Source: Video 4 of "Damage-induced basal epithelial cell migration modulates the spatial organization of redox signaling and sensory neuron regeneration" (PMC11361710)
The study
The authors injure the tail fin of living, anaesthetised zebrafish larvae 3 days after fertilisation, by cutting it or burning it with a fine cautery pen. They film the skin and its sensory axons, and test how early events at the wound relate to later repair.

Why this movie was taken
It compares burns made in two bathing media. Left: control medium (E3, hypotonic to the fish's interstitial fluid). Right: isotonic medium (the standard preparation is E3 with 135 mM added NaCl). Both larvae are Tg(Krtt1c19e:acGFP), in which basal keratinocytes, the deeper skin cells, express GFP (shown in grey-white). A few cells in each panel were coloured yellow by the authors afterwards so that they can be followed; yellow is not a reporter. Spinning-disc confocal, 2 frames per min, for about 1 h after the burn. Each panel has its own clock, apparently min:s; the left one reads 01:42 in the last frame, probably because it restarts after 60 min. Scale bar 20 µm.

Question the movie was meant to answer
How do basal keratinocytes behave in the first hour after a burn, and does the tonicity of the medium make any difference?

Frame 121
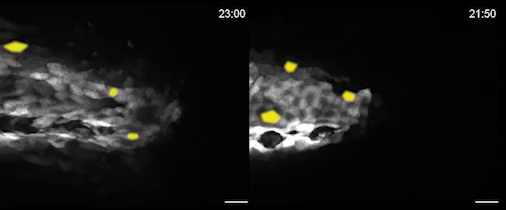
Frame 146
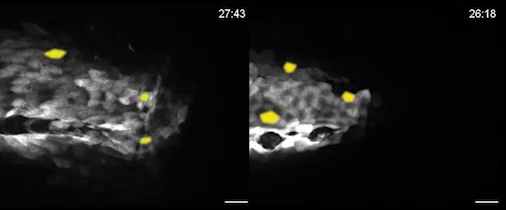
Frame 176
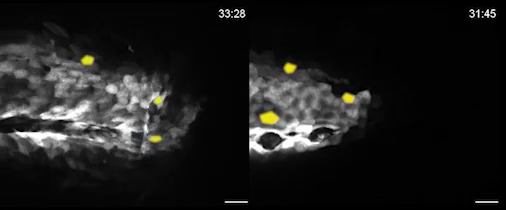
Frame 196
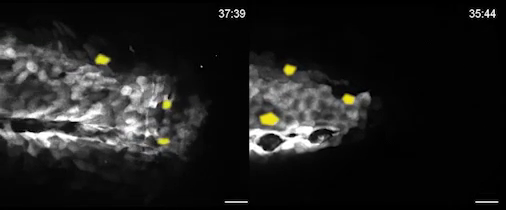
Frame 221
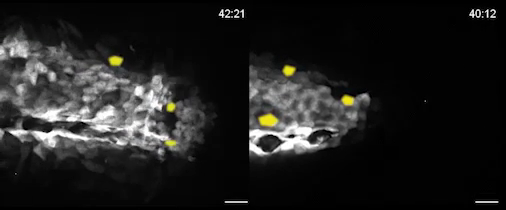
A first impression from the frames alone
Slowing starts at the wound and spreads backward up the fin. Seen: until about frame 101 flow is nearly uniform along the fin. Then the front slows, later the wound-side followed cells, then the farthest followed cell, then unmarked cells deeper in the sheet. Rear cells meanwhile outrun those ahead. Inference: this order fits a jamming or compression front travelling against the flow, rather than one tissue-wide loss of the migration cue. A cue that is lost first near the resealing wound could give the same order.

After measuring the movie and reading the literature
Burned fin skin slowed wound-side first
In one burned fish larva the skin sheet flowing towards the fin tip slowed first near the wound and up to 15-20 minutes later farther back, but a second burned larva kept its slow zone near a tissue fold and a third, seen only as stills, did not clearly slow front-first, so a backward-travelling traffic jam is not established.

What speaks against a general claim comes first. Of three burned larvae with any information, one (this movie) slows wound-side first all along the field. One (Video 1) does so only up to a fold. One (Fig 3-S1, stills read by eye) does not clearly do so. The decisive tests, releasing the crowded tip or changing the medium midway, cannot be done from movies. Cell density and the isotonic flow null were not measured.

In the control larva the observation is real. The basal sheet moves at 0.08-0.10 um/s everywhere at about 15 min, then loses speed wound-side first. The leading edge is slow by about 25 min. The wound-side cells pass half their peak at 25.6 and 28.3 min, the far cell at 33.0 min, unmarked rear tissue at about 38-40 min. All five strips agree in direction. The order survives scaling each position to its own peak, about 0.17 um/s backward at the 75% level. Optical flow was checked on an imposed shift and against followed cells, and duplicate frames were removed. A single tissue-wide stop does not fit this larva.

The jamming reading does not follow. Compression arises automatically when front tissue slows first. Tracers slow at unequal compaction, about two thirds of their 20-min length at the rear but mostly 85-95% near the wound. And half-peak times are stepped: about 25 min beyond a transverse line, then 35-36.6 min nearly together over 23-86 um.

Video 1 helps most. Wound-side tissue slows at 31-37 min; the boundary moves back briefly, then sits at 115-135 um from about 44 to 57 min, next to a visible fold, while tissue behind keeps moving at about 0.06 um/s. Its onset is earlier away from the wound, against my first idea of a wound-started pulse that ends where it began. In favour of the first reader, the main movie has a convergence band moving from about 75 to 10 um between 22 and 45 min. A travelling part in this animal is not excluded.

The opened parts of the source paper do not report the order. Three cells per larva were averaged, and mean control speed stays near 0.05 um/s at 60 min. Fig 6-S1 stayed unopened. Kennard and Theriot already map basal-cell speed by distance and time after laceration, with a wave from the wound and a stop in 15-20 min.

Verdict: ordered slowing is seen in this larva. A local barrier plus later decline is the likeliest inference, at about even odds. The mechanism is untested.

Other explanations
(a) Wound-started pulse or guidance cue that starts and ends wound-side first, or a swelling cue lost as the wound reseals. About 25%. For: in the main larva onset and slowing both spread backward at about 0.2 um/s; a wound-origin speed wave is published. Against: in Video 1 onset is NOT wound-first. The 0.05 um/s threshold is passed at 13-14 min at 5-80 um and at 17-19 min at 114-140 um. No cue was imaged.

(b) Density-threshold jamming front moving against the flow. About 15%. For: final integrated length ratio 0.42-0.57; a convergence band moves backward. Against: convergence follows automatically when front tissue slows first; tracers seeded at 20 min slow at unequal compaction (0.65-0.68 at the rear, mostly 0.85-0.95 wound-side), compaction continues after slowing; Video 1's boundary halts. Cell density was not counted, and compaction is relative to the seeding time.

(c) One tissue-wide cue loss. About 5%. Against: staggered own-peak times. For: 23-86 um reach half-peak within about 1.5 min of each other, and a separable fit holds 98.7% of the uncentred energy, a weak test.

(d) Drift, focus or duplicated frames. Under 5%. Movement differs within one field, duplicates were removed, and debris ahead of the sheet stays near-vertical in the space-time slice. The isotonic panel was not flow-mapped; only its small pixel change was measured (95th percentile 0.96 against 6.73 grey levels).

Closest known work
Nearest opened: PMC7721437 (Kennard and Theriot 2020; passages and 12,000 characters). Same: 3 dpf tailfin, basal-cell velocimetry by distance from wound, wave-like speed propagation from the wound (about 40 um/min), cells polarise, migrate and stop within about 15-20 min, isosmotic NaCl suppresses it. Differs: laceration not burn; about 0.67 against 0.2 um/s here; stopping order not discussed in the passages read; I did not view its Figure 1E, which could already show it.

What is left as new: only the order of slowing after a burn, with a step near a fold, in one larva measured in full and one in part.

Seen in search listings only, not opened: PMC4109844 and PMC7235313, motility waves in monolayers; PMC7404176 and PMC7026004, epithelial jamming in culture. Gault et al. 2014 is cited by both eLife papers but was not found.

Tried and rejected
First flow run, both panels, returned no output; rerun on the left panel only, so the isotonic null was never made. Cross-column tracer spacing gave negative stretches because tracers at different heights cross; replaced by strain integrated along mean-flow paths. Fixed thresholds were not relied on alone; own-peak normalisation added.

Video 1: six rows appear as bright, apparently longer time steps; ordinary-row speeds are then about 10% low and the followed cells' peaks (28.4 min) may be inflated. Late rows contaminate last-crossing times, so its whole-field front fits (0.1-0.25 um/s, r about -0.5 to -0.75) are not used as front speeds, but they are reported because they lean towards the first reader. Its three followed cells began within 11 um of each other and cannot test order. A wound-started pulse as the general explanation was demoted, because Video 1's onset runs the other way. GFP brightness was not used as density.

